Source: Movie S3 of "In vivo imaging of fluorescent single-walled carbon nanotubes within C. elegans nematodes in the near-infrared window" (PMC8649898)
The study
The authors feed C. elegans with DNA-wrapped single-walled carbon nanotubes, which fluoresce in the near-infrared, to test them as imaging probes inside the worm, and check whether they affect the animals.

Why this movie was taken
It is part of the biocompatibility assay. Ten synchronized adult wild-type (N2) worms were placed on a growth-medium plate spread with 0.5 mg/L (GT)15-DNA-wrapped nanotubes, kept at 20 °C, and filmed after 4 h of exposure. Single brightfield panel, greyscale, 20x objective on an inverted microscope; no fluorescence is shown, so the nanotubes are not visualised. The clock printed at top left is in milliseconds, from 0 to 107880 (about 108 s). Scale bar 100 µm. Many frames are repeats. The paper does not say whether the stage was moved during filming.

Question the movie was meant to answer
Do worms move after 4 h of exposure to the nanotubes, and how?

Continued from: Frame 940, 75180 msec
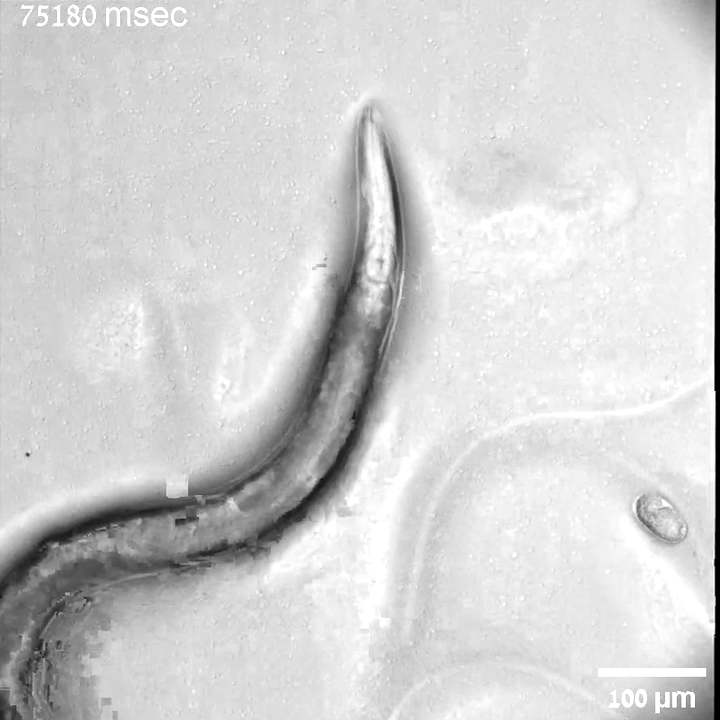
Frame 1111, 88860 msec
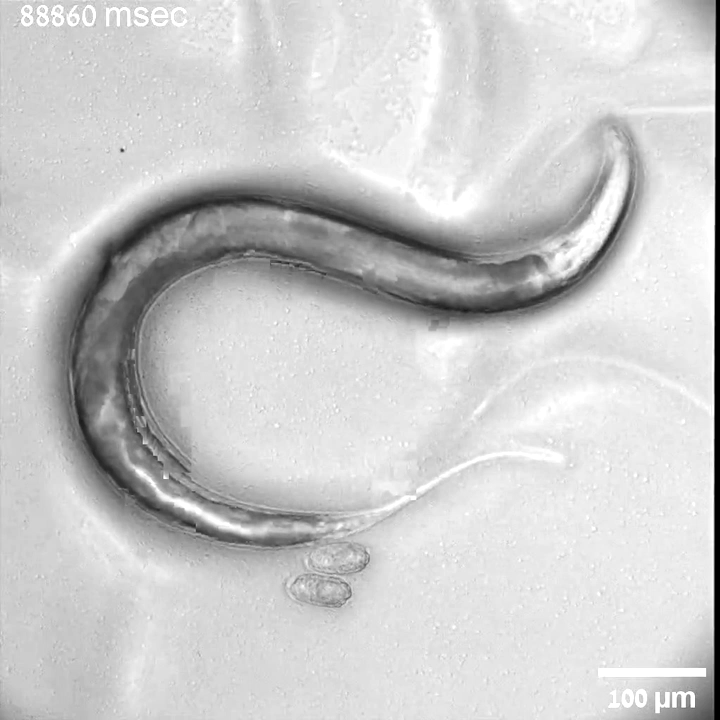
The worm gives up the ventral bend, so the new forward run suggested earlier does not follow. Measured against the egg and the debris speck, the rear of the pharynx retreats roughly 150 µm by 77.6 s. The head then hooks dorsally during a short forward push of about 80-90 µm, but a second reversal of nearly 200 µm follows by 84.3 s, leaving an empty groove.

This time dorsal drive wins. By 86.7 s the body forms a deep dorsal C, the second such turn, with nose and tail about 130 µm apart. The worm then crawls forward at roughly 65 µm/s while the head swings ventrally, and the tail leaves a thin trace. Opposite bends now coexist along one body, so dorsal and ventral muscles are probably alternating in sequence again as the wave travels back.

A faint mark near the expected vulval position lies on the outer flank, supporting the dorsal reading. A narrow bright line in the rear is probably the intestinal lumen. The egg pair by the tail is probably the one seen earlier; no new laying is seen.

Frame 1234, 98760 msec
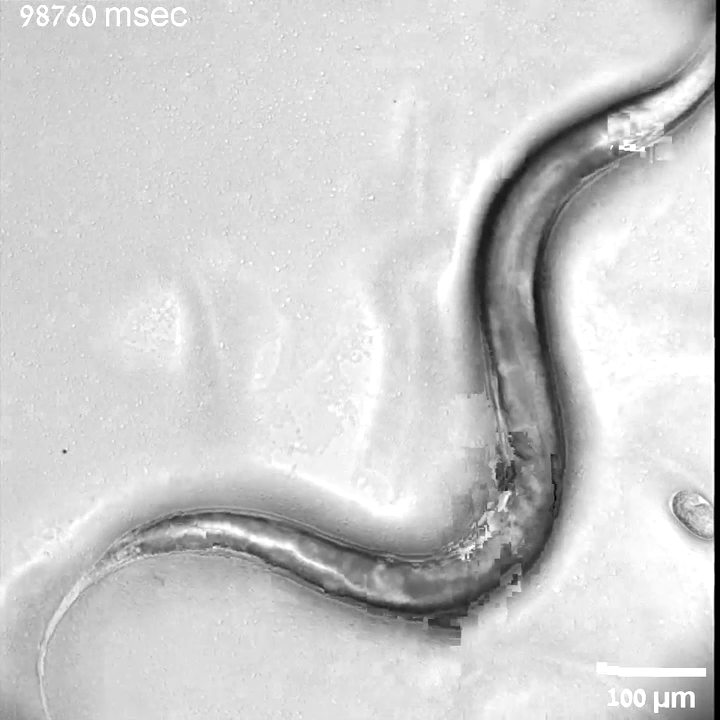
The worm interrupts a forward run with one reversal, then uses a ventral bend to set a new course. Measured against the eggs, the rear of the pharynx first advances roughly 340 µm in 3.4 s, while the head swaps its ventral bend for a dorsal one. The worm then backs up by about 180-200 µm before 95.4 s, and its head hooks ventrally. Forward crawling resumes at roughly 85-105 µm/s, carrying the trunk into that bend while the head begins a dorsal one. A notch about 550 µm behind the nose, on the flank that becomes concave, supports the ventral reading.

Three alternating bends now span the body, so the full travelling wave is restored. In other work, short reversals usually lead to shallow turns and long ones to omega turns, probably because the command circuits engage turning neurons more strongly as reversals lengthen; this turn fits that pattern. Speed stays within the earlier range, so there is no clear fatigue after nearly 100 s. No new egg is recognisable, but compression hides the expected vulval region at the end.

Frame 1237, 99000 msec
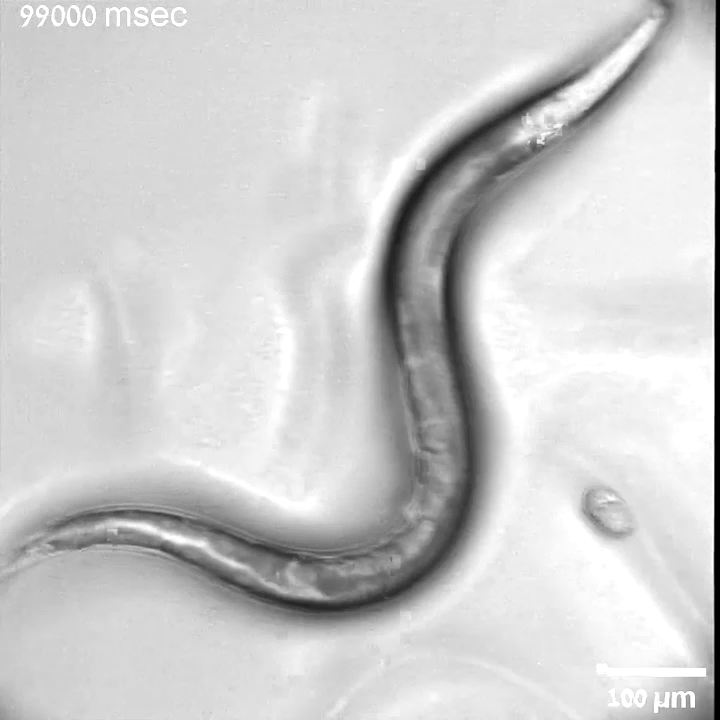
The worm has almost stopped advancing, yet it keeps its three alternating bends. Nearly all the displacement over this quarter second is a stage shift, because the egg and the agar ridges move with the trunk. Against them, the rear of the pharynx and the mid-body contents advance by less than about 8 µm, whereas the previous pace would have carried them 20-25 µm. Forward drive has therefore probably eased, either as a brief pause or before another reversal, although compression in the earlier frame limits this reading. Held muscle tone or friction with the agar could equally keep the posture.

The sharper view resolves a fold running inward from the concave mid-body flank, about 515 µm behind the nose. It is probably the vulva, which supports reading the latest turn as ventral. Lumpy, rounded contents just behind it are consistent with retained embryos. No egg lies beside it, so the previously hidden region shows no sign of fresh laying.

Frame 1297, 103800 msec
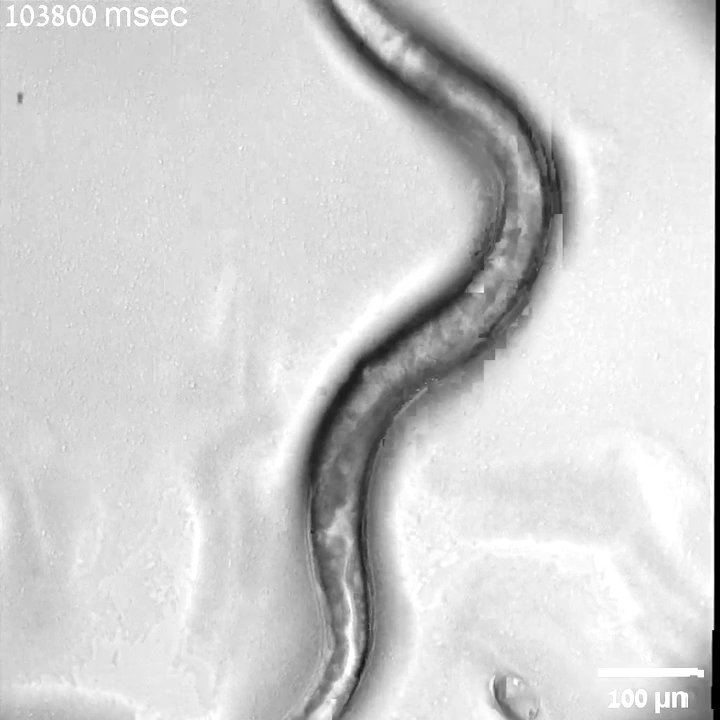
The worm resumes its forward run after a hesitation, turning its head onto a ventral course. Measured against the egg, the rear of the pharynx gains about 40 µm by 99.7 s, then only about 10 µm in the next second while the nose swings dorsally. The possible reversal raised earlier is not seen. The nose then sweeps roughly 130 µm ventrally, and the pharynx accelerates from about 90 to perhaps 130 µm/s before seeming to slow near the end, where compression limits the reading.

The trunk follows the head around this bend, while the dorsal bend behind stays almost fixed on the agar as successive body segments pass through it. Dorsal and ventral muscles are therefore probably still contracting in sequence, with B-type neurons likely passing the bends backward.

A dark notch roughly 500-550 µm behind the nose, probably the vulva, now lies on the outer flank of that dorsal bend, supporting the ventral reading. No new egg lies beside it.

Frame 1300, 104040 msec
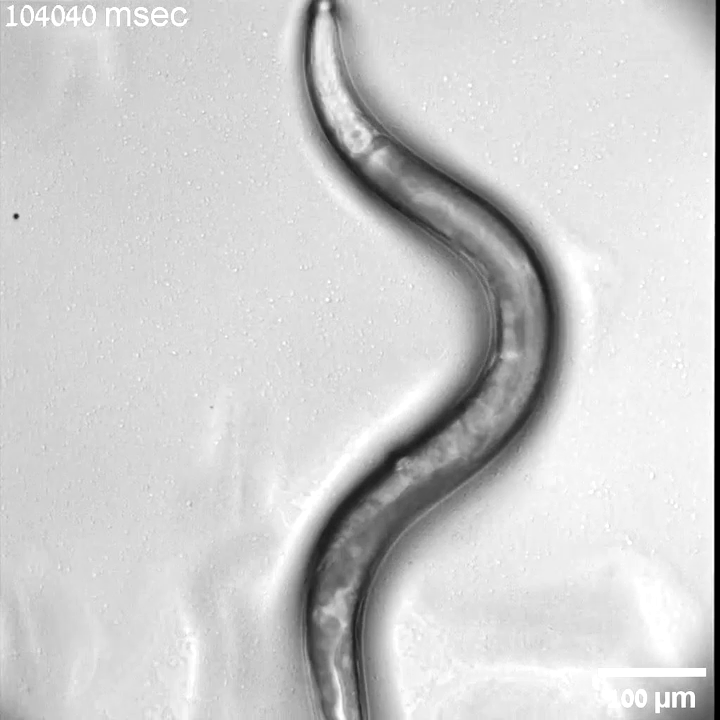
The worm keeps crawling forward along its established wave, and its head already carries the next dorsal bend. Much of the displacement is a stage shift. Measured against the debris speck, the vulva-like notch and internal gut marks advance roughly 30-45 µm in 0.24 s, or about 125-190 µm/s, while the trunk bends stay nearly fixed on the agar. Compression in the earlier frame could inflate that speed, but the slowing suspected before is not supported.

The notch, about 550 µm behind the nose, is leaving the dorsal bend for the ventral one ahead. Muscles at that level are therefore probably switching, with dorsal ones relaxing as ventral ones contract.

The sharper view resolves lumpy, rounded contents between the notch and a bright cross-line some 400 µm behind the nose. These are probably embryos in the anterior uterus, and the line, seen earlier as a tissue boundary, may mark its front end near the spermatheca. No new egg lies beside the notch.

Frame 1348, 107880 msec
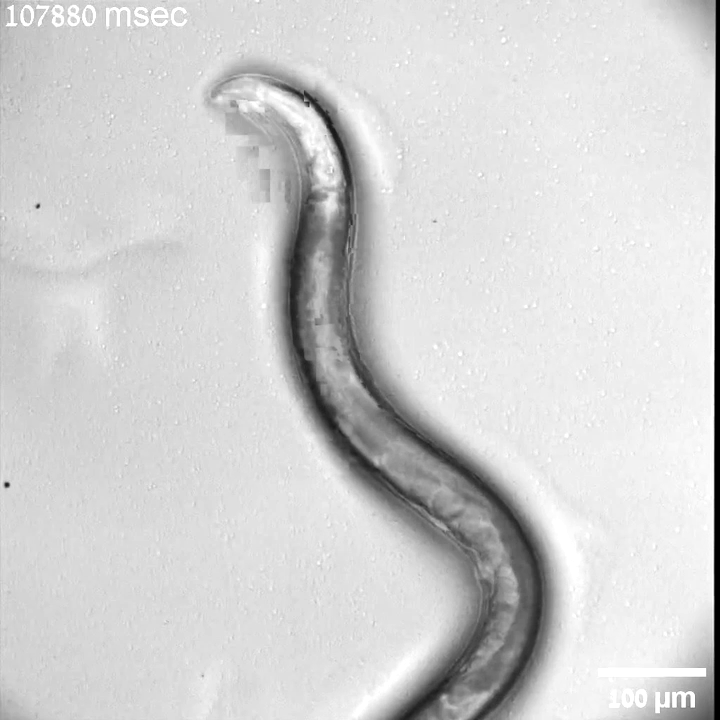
The worm is still crawling forward at the end of the movie, but in a slower, halting run, and its head finishes in a ventral hook. Measured against the debris speck, the rear of the pharynx advances about 75 µm by 104.8 s, nearly stalls for half a second, creeps on, then regains roughly 80 µm/s. The nose swings dorsally until about 106 s, then ventrally, covering nearly 100 µm in the last 0.7 s and leaving an empty imprint on its dorsal side. Ventral head muscles have probably contracted as dorsal ones relaxed; this may start a turn or be a passing swing.

The mid-body's ventral bend stays fixed on the agar while about 200 µm of worm slides through. The vulval region has now entered its inner flank, supporting the muscle switch predicted earlier. No new egg is seen.

After 4 h this animal can thus crawl, reverse and turn both ways, with no visible paralysis, but one worm without its control cannot exclude subtler effects.

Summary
The adult worm crawls by contracting its dorsal and ventral body-wall muscles alternately. From other work, command interneurons choose direction, motor neurons and stretch feedback pass each bend along, and the agar groove turns the bends into thrust.

At 0 s the front half of the body holds a smooth, shallow S. Between about 2.4 and 6.2 s the worm backs up roughly 600 µm in two stages, then slides through an omega-shaped loop by 9.4 s. It reverses again and, by 11.8 s, coils until its head crosses its own body. Further reversals and turns follow at 14-19 s and 24-28 s. One egg appears beside the vulval region at 22.1-22.3 s and two more at 30.3-30.5 s. From 37 to 66 s short forward runs (up to about 200 µm/s) alternate with reversals; the head often bends without committing the body to a turn. Deep dorsal bends follow reversals at about 69 and 86 s, while the worm is back beside its own eggs. From about 95 s it mostly crawls forward, with brief hesitations, until the end at 107.9 s. Bends pass smoothly along the body throughout.

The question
The movie answers partly. This worm clearly moves: it crawls forward (39.4-41.6 s, 96-107.9 s), reverses (2.4-6.2 s, 31.7-38.5 s), makes an omega-type turn (by 9.4 s) and bends deeply dorsally (69 s, 86 s). Measurements against eggs and debris separate this from stage shifts, which run along two fixed axes as if the stage was moved to follow the worm. Opposite bends along one body at 60.1, 88.9 and 107.9 s show retained wave coordination, so there is no visible paralysis or obvious fatigue.

The paired control movie (0.1 M NaCl, matched by file order) also shows one worm that crawls, reverses at least seven times, bends deeply and comes to have two eggs beside it. Frequent reversal and turning are therefore not peculiar to the nanotube worm. One worm per condition, without a pre-exposure record, still cannot show that movement is normal. No frame confirms the treatment or nanotube uptake, and compression limits speed measurements.

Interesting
*Frequent direction switching.* The worm reverses about thirteen times in 108 s, which is well supported, although the count depends on where a halting reversal is split. The control's repeated reversals argue for a shared cause, such as local search or responses to light, handling or stage jolts, but a nanotube effect on the rate is not excluded. Blinded tracking of many treated and control worms on a still stage would separate these; touch-insensitive *mec-4* mutants would test the jolts.

*Deep turns to both sides.* The head-crossing coil resembles a delta turn, which in other work reorients the worm dorsally by over-turning through the ventral side (PMC5030097). Two later turns reach the dorsal side differently, through open dorsal Cs, whereas omega turns are ventral. I am fairly sure of the sides, because freshly laid eggs and the vulval notch lie on the same flank. A ventral-cord marker would settle it, and calcium imaging of SMD and RIV neurons could show what sets the turn's side.

*Egg laying in forward runs.* Three eggs appear on bare agar as the vulva passes, in two events about 8 s apart, and rounded contents suggest more are retained. Laying is almost certain, though expulsion falls between frames. Both events come during forward crawling, which fits other work in which HSN neurons drive egg laying and raise forward speed together (PMC10081309); the neurons are not imaged here. HSN and vulval-muscle calcium imaging during tracking would test it; brood counts and hatching would test reproductive effects.

